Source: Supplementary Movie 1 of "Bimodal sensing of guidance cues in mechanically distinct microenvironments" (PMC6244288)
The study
The authors print narrow lines or grids of adhesion ligand on polyacrylamide gels of defined stiffness and film how human breast carcinoma cells behave on them, with and without drugs that act on the cytoskeleton or on adhesion signalling.

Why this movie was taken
It is the vehicle control (DMSO, no inhibitor) on a soft gel (G' = 2.3 kPa) carrying parallel lines of type-I collagen in one direction only. The cells are MDA-MB-468, a triple-negative human breast adenocarcinoma line; they carry no stated fluorescent marker and are seen in transmitted light (grey). Left panel: cells with the collagen lines overlaid in red; right panel: the same field without the overlay. Lines are 1 µm wide and 15 µm apart, which serves as the scale; no scale bar is visible in the first and last frames. The printed clock (hours:minutes) runs from 00:00 to 04:30 over 181 frames, about 1.5 min per frame; the methods state 2 min for live imaging.

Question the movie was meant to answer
How do the shape, extent and position of untreated cells change over time on soft, one-directional collagen lines?

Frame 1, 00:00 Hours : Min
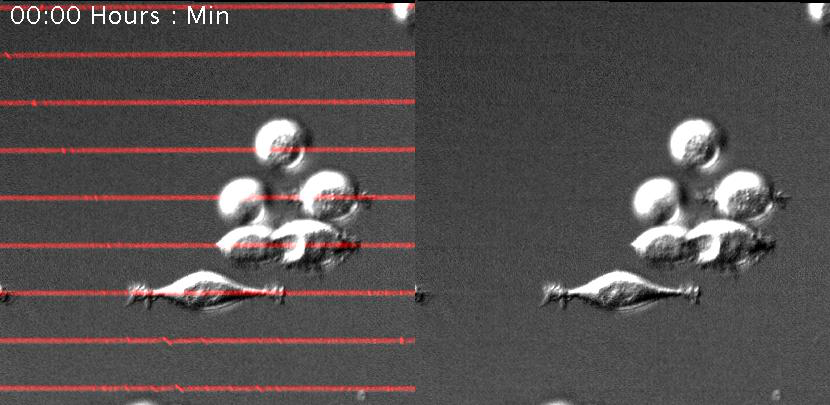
MDA-MB-468 carcinoma cells sit on a soft gel where, in principle, only the 1 µm collagen lines offer adhesion. Cells generally grip type-I collagen through integrins such as α2β1. Actin polymerisation pushes the membrane outward, new adhesions hold that advance, and myosin II pulls back through the same adhesions against the gel. A soft gel yields to this pull, which in many cells limits adhesion growth and spreading. A single line restricts lasting adhesion to one axis, so a cell that spreads should become bipolar. This drug-free control asks how far that happens, and whether the cells then move, when contractility and signalling are intact.

The population starts in mixed states. One cell is already a spindle of about 50 µm along a single line, its thick, probably nucleus-containing body drawn into two tapering arms. Both arms end in frayed, ruffled tips a few micrometres wider than the line, suggesting that protrusions probe sideways but hold mainly on collagen. With two opposed tips, it has no obvious front. Above it, two touching cells are partly spread along the next line. Three others remain nearly spherical, about 16 µm across; one already has small ruffled protrusions on both sides along its line. Whether the round cells are still attaching, weakly adherent or preparing to divide cannot be told yet.

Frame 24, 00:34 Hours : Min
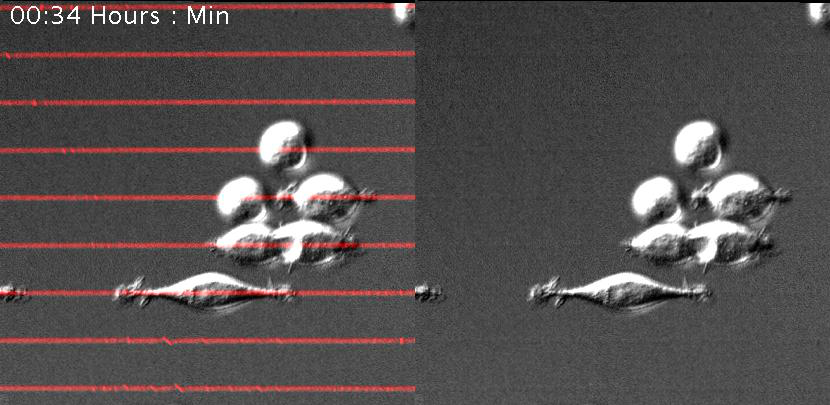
The spindle cell is lengthening from both ends rather than migrating, taking it from roughly 50 to 58 µm, but the ends are not equal: one tip advances about 5 µm along the collagen and the other about 3 µm. The body does not follow the faster tip; it slips 1–2 µm toward the slower one. Probably, actin-driven protrusion at each tip gains new integrin grip faster than myosin pulls it back, and the body's position reflects the pull between the two ends rather than which tip advances faster. Fine spikes splay sideways from the tips and vanish within minutes without widening the cell. This supports the idea that probing beyond the line finds nothing lasting to hold.

The round cell that already had protrusions is now spreading, its sphere drawn into a lemon shape as ruffled extensions persist on both sides. In the touching pair, the outer end of one cell extends into a small frayed tip. Another cell's tip, just inside the field edge at the start, advances about 4 µm along the spindle's line toward it. The other two cells stay round without a cleavage furrow, so weak adhesion and mitotic rounding both remain possible.

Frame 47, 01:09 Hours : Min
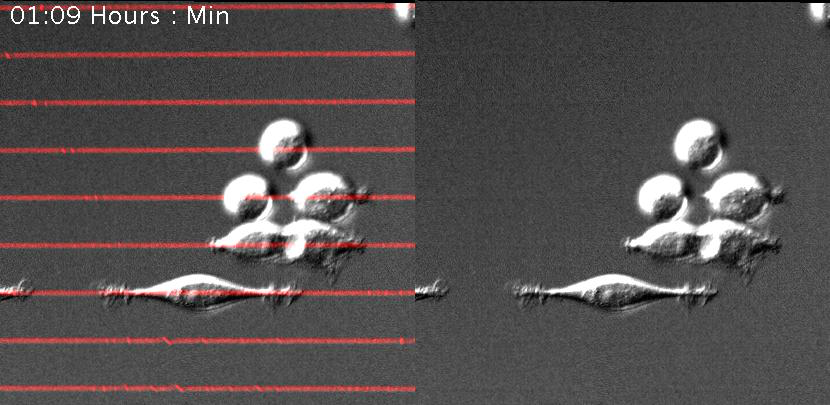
The spindle cell's tug-of-war is tilting. One tip advances steadily by about 4–5 µm while the opposite tip mostly holds until a small late gain, so the cell reaches about 63 µm and its body shifts roughly 4 µm toward the leading tip. Probably the advancing end forms new integrin grip faster, and tension carries the nucleus-containing body forward, while the other end has not released. This is elongation with slow drift, not yet migration by rear retraction.

The lemon-shaped cell retracts its inner protrusion by about 00:57, leaving a short point, so its two-sided spreading did not persist; myosin pull probably overcame weak adhesion there.

In the touching pair, one cell spreads a fringe of spikes sideways from about 00:57, reaching roughly 12 µm off its line. It lasts longer than earlier lateral probes but has not visibly secured the next line. The two round cells remain unspread without furrows, making division less likely but not excluded.

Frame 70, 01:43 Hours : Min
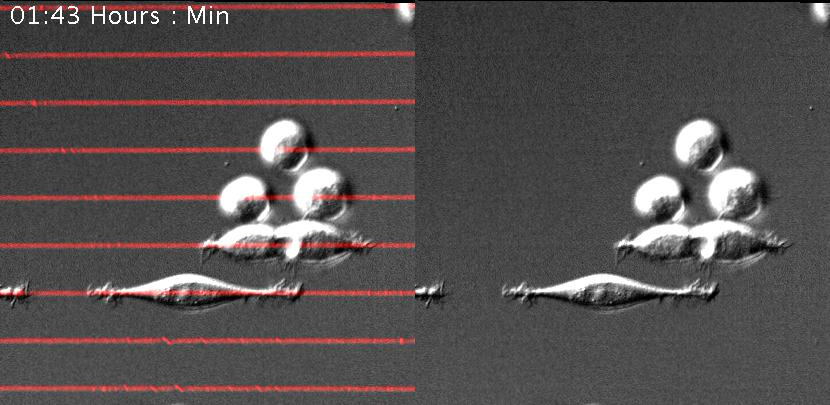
The probing cells keep what they gain along collagen and lose what they extend off it. In the touching pair, the sideways fringe shrinks back by about 01:31 without securing the next line, while the outer tips gain 2–3 µm along their own line. The pair now resembles a two-cell spindle, about 54 µm long, still joined at its contact.

The spindle cell's trailing arm also sends a thin strand across the gap toward the pair, longest near 01:27 and shortening after 01:32. From about 01:39 thin strands hang from the pair's contact toward the arm instead, so both neighbours probe this gap; they may touch, but no strand keeps one position for more than a few minutes. The leading tip gains another 4 µm while the trailing tip holds, so the cell reaches about 67 µm and its body follows by about 3 µm. Tension probably recentres the body between the tips.

The lemon-shaped cell loses its inner point, then its outer protrusion, and is nearly spherical by 01:37, so its earlier spreading was reversible. Contractility outcompeting weak adhesion fits, but mitotic rounding is possible. The other two round cells remain unspread.

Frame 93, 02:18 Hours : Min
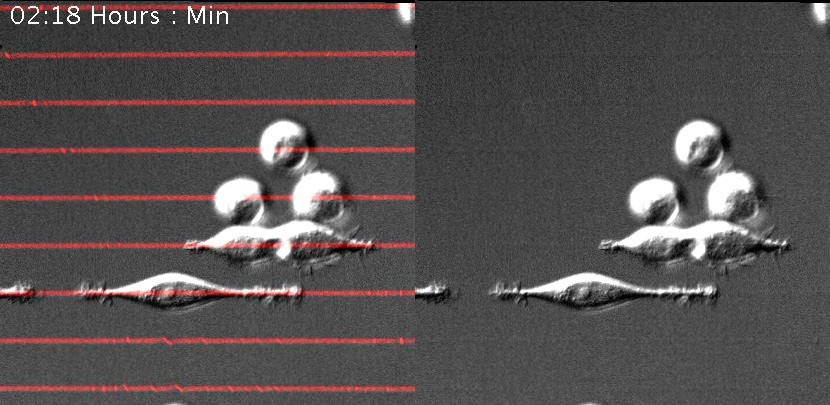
The spindle cell now moves its body along the collagen without releasing its rear. The leading tip gains about 4 µm, mostly after 02:06, while the body shifts steadily by about 5 µm and the trailing tip stays put. The cell therefore reaches about 71 µm, its trailing arm drawn into a longer, thinner stalk fringed with short spikes. Probably adhesions at the rear tip still resist myosin-driven tension, so forward pull stretches that arm instead of detaching it. A neighbour's tip creeps closer on the same line, narrowing the gap to about 12 µm.

The touching pair becomes similarly polarised: its outer tip on the spindle's leading side extends about 5 µm as a narrow neck, the opposite tip changes less, and the joined cells reach about 60 µm. A strand joins the pair's underside to the spindle's trailing tip between about 01:55 and 01:59, is gone by 02:00, and others cross briefly near 02:15. Each lasts only minutes, so none forms a lasting link.

All three round cells, including the former lemon-shaped one, remain rounded without furrows, so their cause stays unresolved.

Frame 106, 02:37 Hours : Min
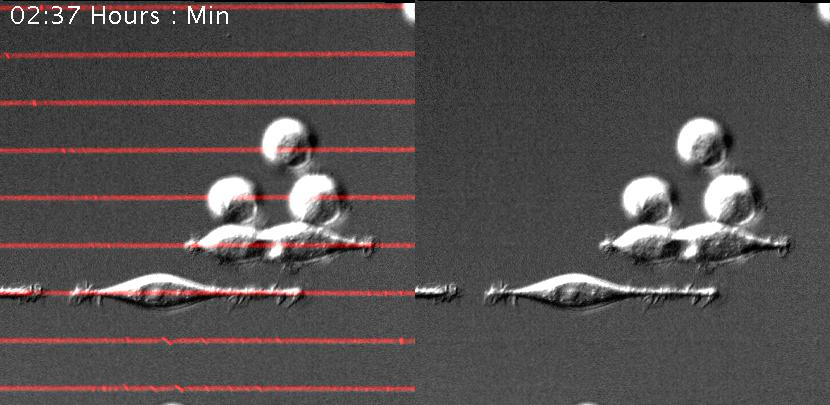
The spindle cell keeps transporting its body along the collagen while its ends nearly stall. The body advances another 4–5 µm, but the leading tip gains only about 1.5 µm and the trailing tip holds, leaving the cell near 72 µm. The leading arm therefore shortens as the trailing stalk lengthens. The body now sits about 8 µm ahead of the midpoint, so my earlier idea that tension recentres it no longer fits. More likely, myosin-driven contraction pulls it toward a firmly gripped front, while rear adhesions still resist release.

The touching pair shows a similar, smaller shift: its outer tips hold at about 59–60 µm, while the contact moves 2–3 µm toward the spindle's leading side. The two nearest round cells move slightly the same way, perhaps carried by contact.

A strand bridges the spindle's trailing tip and the pair's underside around 02:24, then is lost by 02:27, again without lasting grip. The neighbour's tip closes the gap to about 9 µm. No round cell spreads or divides.

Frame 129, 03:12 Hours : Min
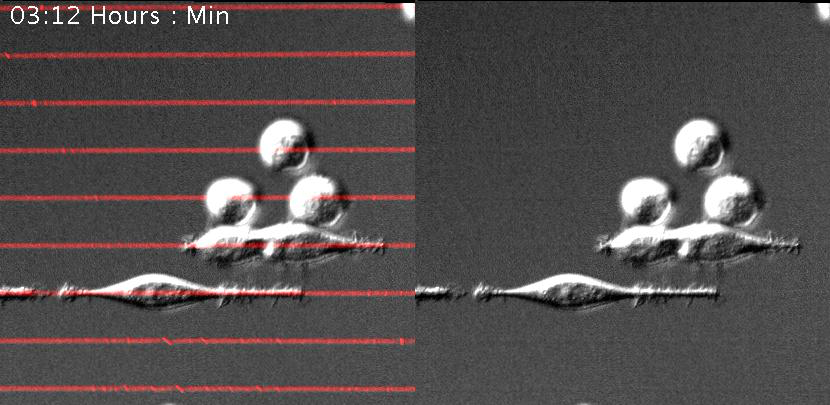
The spindle cell has switched from moving its body to extending its front again. The leading tip gains about 4 µm along the collagen, fairly steadily, as a narrow neck, while the body follows by only 1–2 µm and the trailing tip still holds, so the cell reaches about 76 µm. With the previous interval, this suggests an alternating cycle in which protrusion lays down new grip and contraction later brings the body forward. Without rear release, each cycle lengthens the cell. The neighbour's thicker tip edges back slightly, but from about 03:06 it pushes a thin, frayed extension past that tip along the shared line. By 03:12 only 1–2 µm separates it from the spindle, so contact is now close to possible.

The touching pair lengthens to about 64 µm, mainly as the tip away from the spindle's leading side gains about 3 µm, so its polarity is less fixed than I suggested.

A stout strand runs from the pair's contact to the spindle's trailing arm at about 02:45–02:48, and thinner ones follow from both cells at shifting positions. This fits renewed probing rather than stable anchorage. The round cells neither spread nor divide; over three hours without a furrow makes mitosis unlikely for the two that never spread.

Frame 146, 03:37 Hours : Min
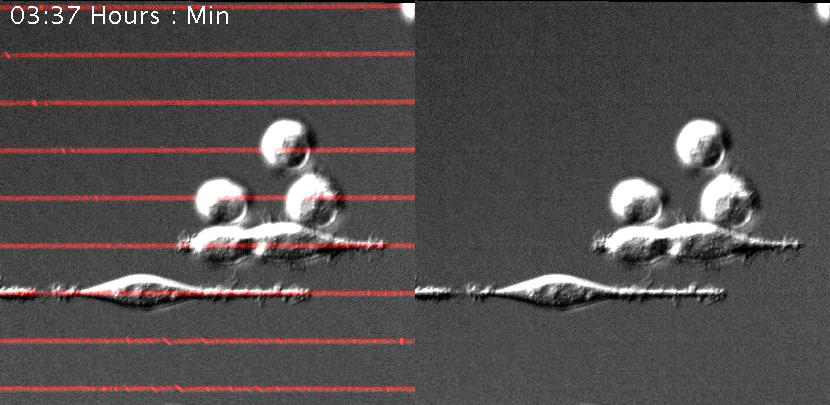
The spindle cell moves its body forward again, supporting the alternating cycle of extension and contraction. The body advances about 4 µm along the collagen, fastest between 03:16 and 03:24, while the leading tip gains only about 2 µm. The rear still does not release: its tip flickers, then ends about 2 µm farther out, taking the cell to roughly 80 µm. The "trailing" end therefore remains able to protrude and grip, so tension probably draws the body forward between two anchored ends.

The spindle's front meanwhile comes within about 1 µm of the neighbour's tip between 03:25 and 03:34. That is too close to tell touching from not touching here. By 03:37 the neighbour's frayed edge has begun to withdraw and 2–3 µm of line is open again, while the spindle's tip keeps its place.

In the touching pair, the contact shifts about 3 µm toward the spindle's leading side while the outer tips change little. The nearest round cell on that side moves similarly, probably carried along. Strands between pair and spindle remain transient.

The other round cell beside the pair raises spikes on its free surface, showing active cortical actin without spreading. No furrow appears.

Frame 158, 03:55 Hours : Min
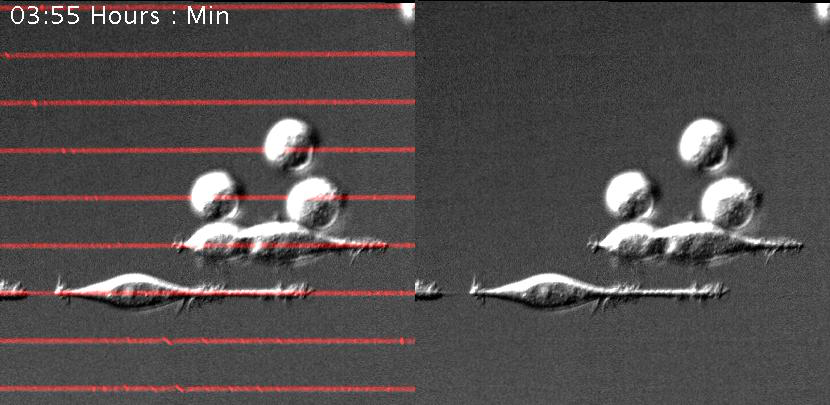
The spindle cell's front now gives ground for the first time, while its rear still holds. The neighbour retreats first and farthest, its tip withdrawing about 4 µm. The spindle's tip holds until about 03:48, then pulls back only about 2 µm by 03:55, so the gap reopens to roughly 7 µm. Retreat after a close approach fits contact inhibition of locomotion, in which touching cells locally damp protrusion and lose adhesion at the contact, as shown in neural crest cells [PMC5988567]. But touching is not resolved here, the two retreats are unequal and staggered, and independent retractions could coincide.

The body still moves about 3 µm forward, so the front arm shortens into a blunt taper and overall length stays near 80 µm. Myosin is probably pulling tip and body toward each other, making the front less firmly gripped than I proposed. Brief sideways spikes, including a fan at the root of the rear arm, again secure nothing.

In the pair, the contact shifts another 3 µm toward the spindle's leading side, and the adjacent round cell follows. The other round cell's spikes regroup on its outer side without spreading it.

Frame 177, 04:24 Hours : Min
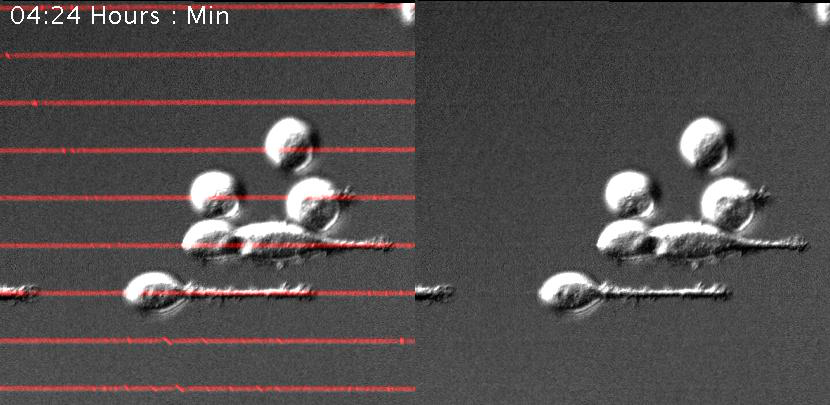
The spindle cell loses its front grip, and the end I called trailing proves the stronger anchor. Its leading tip thins and gives way only about 2 µm by 04:19, then recoils some 18 µm before 04:24. The body rounds up and is drawn back 6–7 µm, while the opposite tip holds, leaving the cell near 59 µm instead of 80. Slow creep followed by collapse fits front adhesions failing under stored myosin tension. My extension–contraction cycle therefore did not lead to rear release; here the front yielded.

The neighbour meanwhile advances about 4 µm. Contact-induced repulsion remains possible, but it would not explain the delay by itself.

In the pair, the front cell also loses its frayed tip and becomes blunt and domed, the opposite tip gains about 2 µm, and the notch between the cells deepens, though they remain joined. The spiky round cell keeps a short, frayed protrusion along its own collagen line, perhaps beginning to spread.

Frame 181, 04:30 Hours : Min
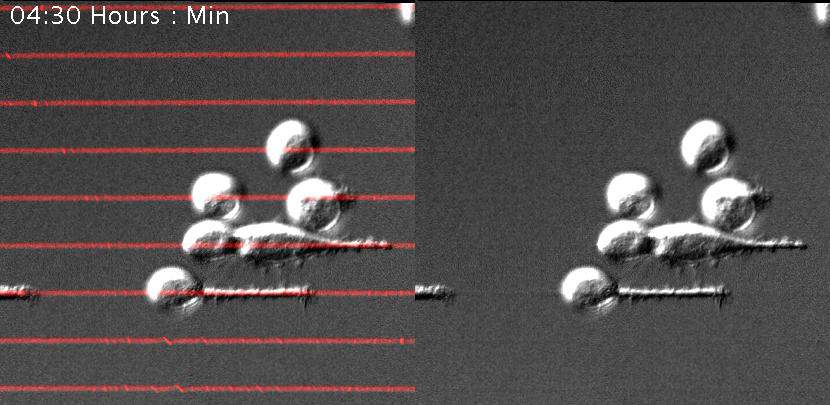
The spindle cell keeps collapsing toward its surviving anchor. Its free side retreats another 6 µm along the collagen, about 2 µm per frame at first and about 1 µm in the last one, and the body's centre moves about 5 µm, the rest being rounding. The far tip stays put and length falls to about 53 µm. This slowing fits elastic recoil giving way to continued myosin shortening of the arm, although the two cannot be separated here. The body is now almost spherical, about 17 µm across, and shows no new protrusion on its former leading side. Because the anchored tip does not advance, this is retraction rather than reversed migration. Entry into mitosis could also round the body; the one-sided recoil within minutes fits mechanical detachment better, but recording stops too soon to exclude it.

Strands bridge the pair and the spindle's arm from 04:27, thickest near 04:28 and fading by 04:30, while the pair's length barely changes. The round cell's small protrusion persists without spreading.

Over 4.5 hours this untreated cell elongated from 50 to 80 µm, but the gain depended on grip at both ends: losing one erased nearly all the length and, by my earlier estimates, about half the body's advance.

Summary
Integrin adhesion to narrow collagen lines probably opposes myosin tension here, so a cell's length depends on grip at both ends. The spindle cell lengthened along one line from about 50 µm (00:00) to 67 µm (01:43) and 80 µm (by 03:37). Its body moved about 22 µm toward one side by 03:55, while the opposite tip held and even gained some ground. Sideways spikes secured no lasting hold off the line. The leading tip came within about 1 µm of a neighbour's tip at 03:25–03:34, and both then drew back, the neighbour first. Between 04:19 and 04:24 the leading tip recoiled some 18 µm; by 04:30 the body was nearly round, the cell about 53 µm long and the body's net advance about 10 µm. The touching pair lengthened from about 45 to 65 µm, but late on its front cell rounded while the other kept a long arm. One round cell spread briefly, rounded by 01:37, then regained a small protrusion. The other two never spread. No division was seen.

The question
The untreated cells that spread, the spindle and the touching pair, became longer along the collagen but stayed confined to their lines, and their extension was unstable. The spindle cell shows this at 00:00, 01:43, 02:37 and 03:55; 04:30 shows the reversal. Position changed mainly by movement of the body between gripped ends, with little net migration. Round cells shifted up to about 9 µm without spreading, some perhaps carried by neighbours. The movie answers clearly for the spindle cell and partly for the population: few cells are visible, three are mostly round, and 4.5 hours ends in mid-retraction. It cannot separate the effects of stiffness, line geometry or drugs. In the companion stiff-gel control an isolated spindle also rounds up, so such a collapse is not special to soft gel. In the companion blebbistatin movie on soft lines a cell does gain a temporary hold on the next line, which fits contractility limiting lateral anchorage; each is a single cell.

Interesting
First, the front failed although the body had advanced toward it. The long-held opposite arm may have carried stronger adhesions, making body movement a poor predictor of the stronger end. The collapse is certain, its cause is not; imaging paxillin with traction force, or cutting one arm by laser, would test it. Two rivals remain. Near-contact with the neighbour ended about 45 minutes before the recoil, so it would need a delayed effect, and the stiff-gel spindle rounded without touching another spread cell. Mitotic rounding is less likely because only one end let go, but filming longer with a DNA label would decide.

Second, thin strands repeatedly bridged the pair and the spindle's arm across bare gel (for example 01:55–01:59, 02:45–02:48 and 04:27–04:30), some growing from the pair and some from the arm. They may be filopodia touching a neighbour or retraction fibres. Their recurrence is clear, contact and function are not; membrane and actin labels at higher resolution would distinguish these.

Third, cells on the same pattern differed greatly, two staying round throughout. Low integrin activity, poor ligand access or poor viability could explain this; I cannot rank them. Viability dye, active β1-integrin staining and integrin activation with manganese would separate them.

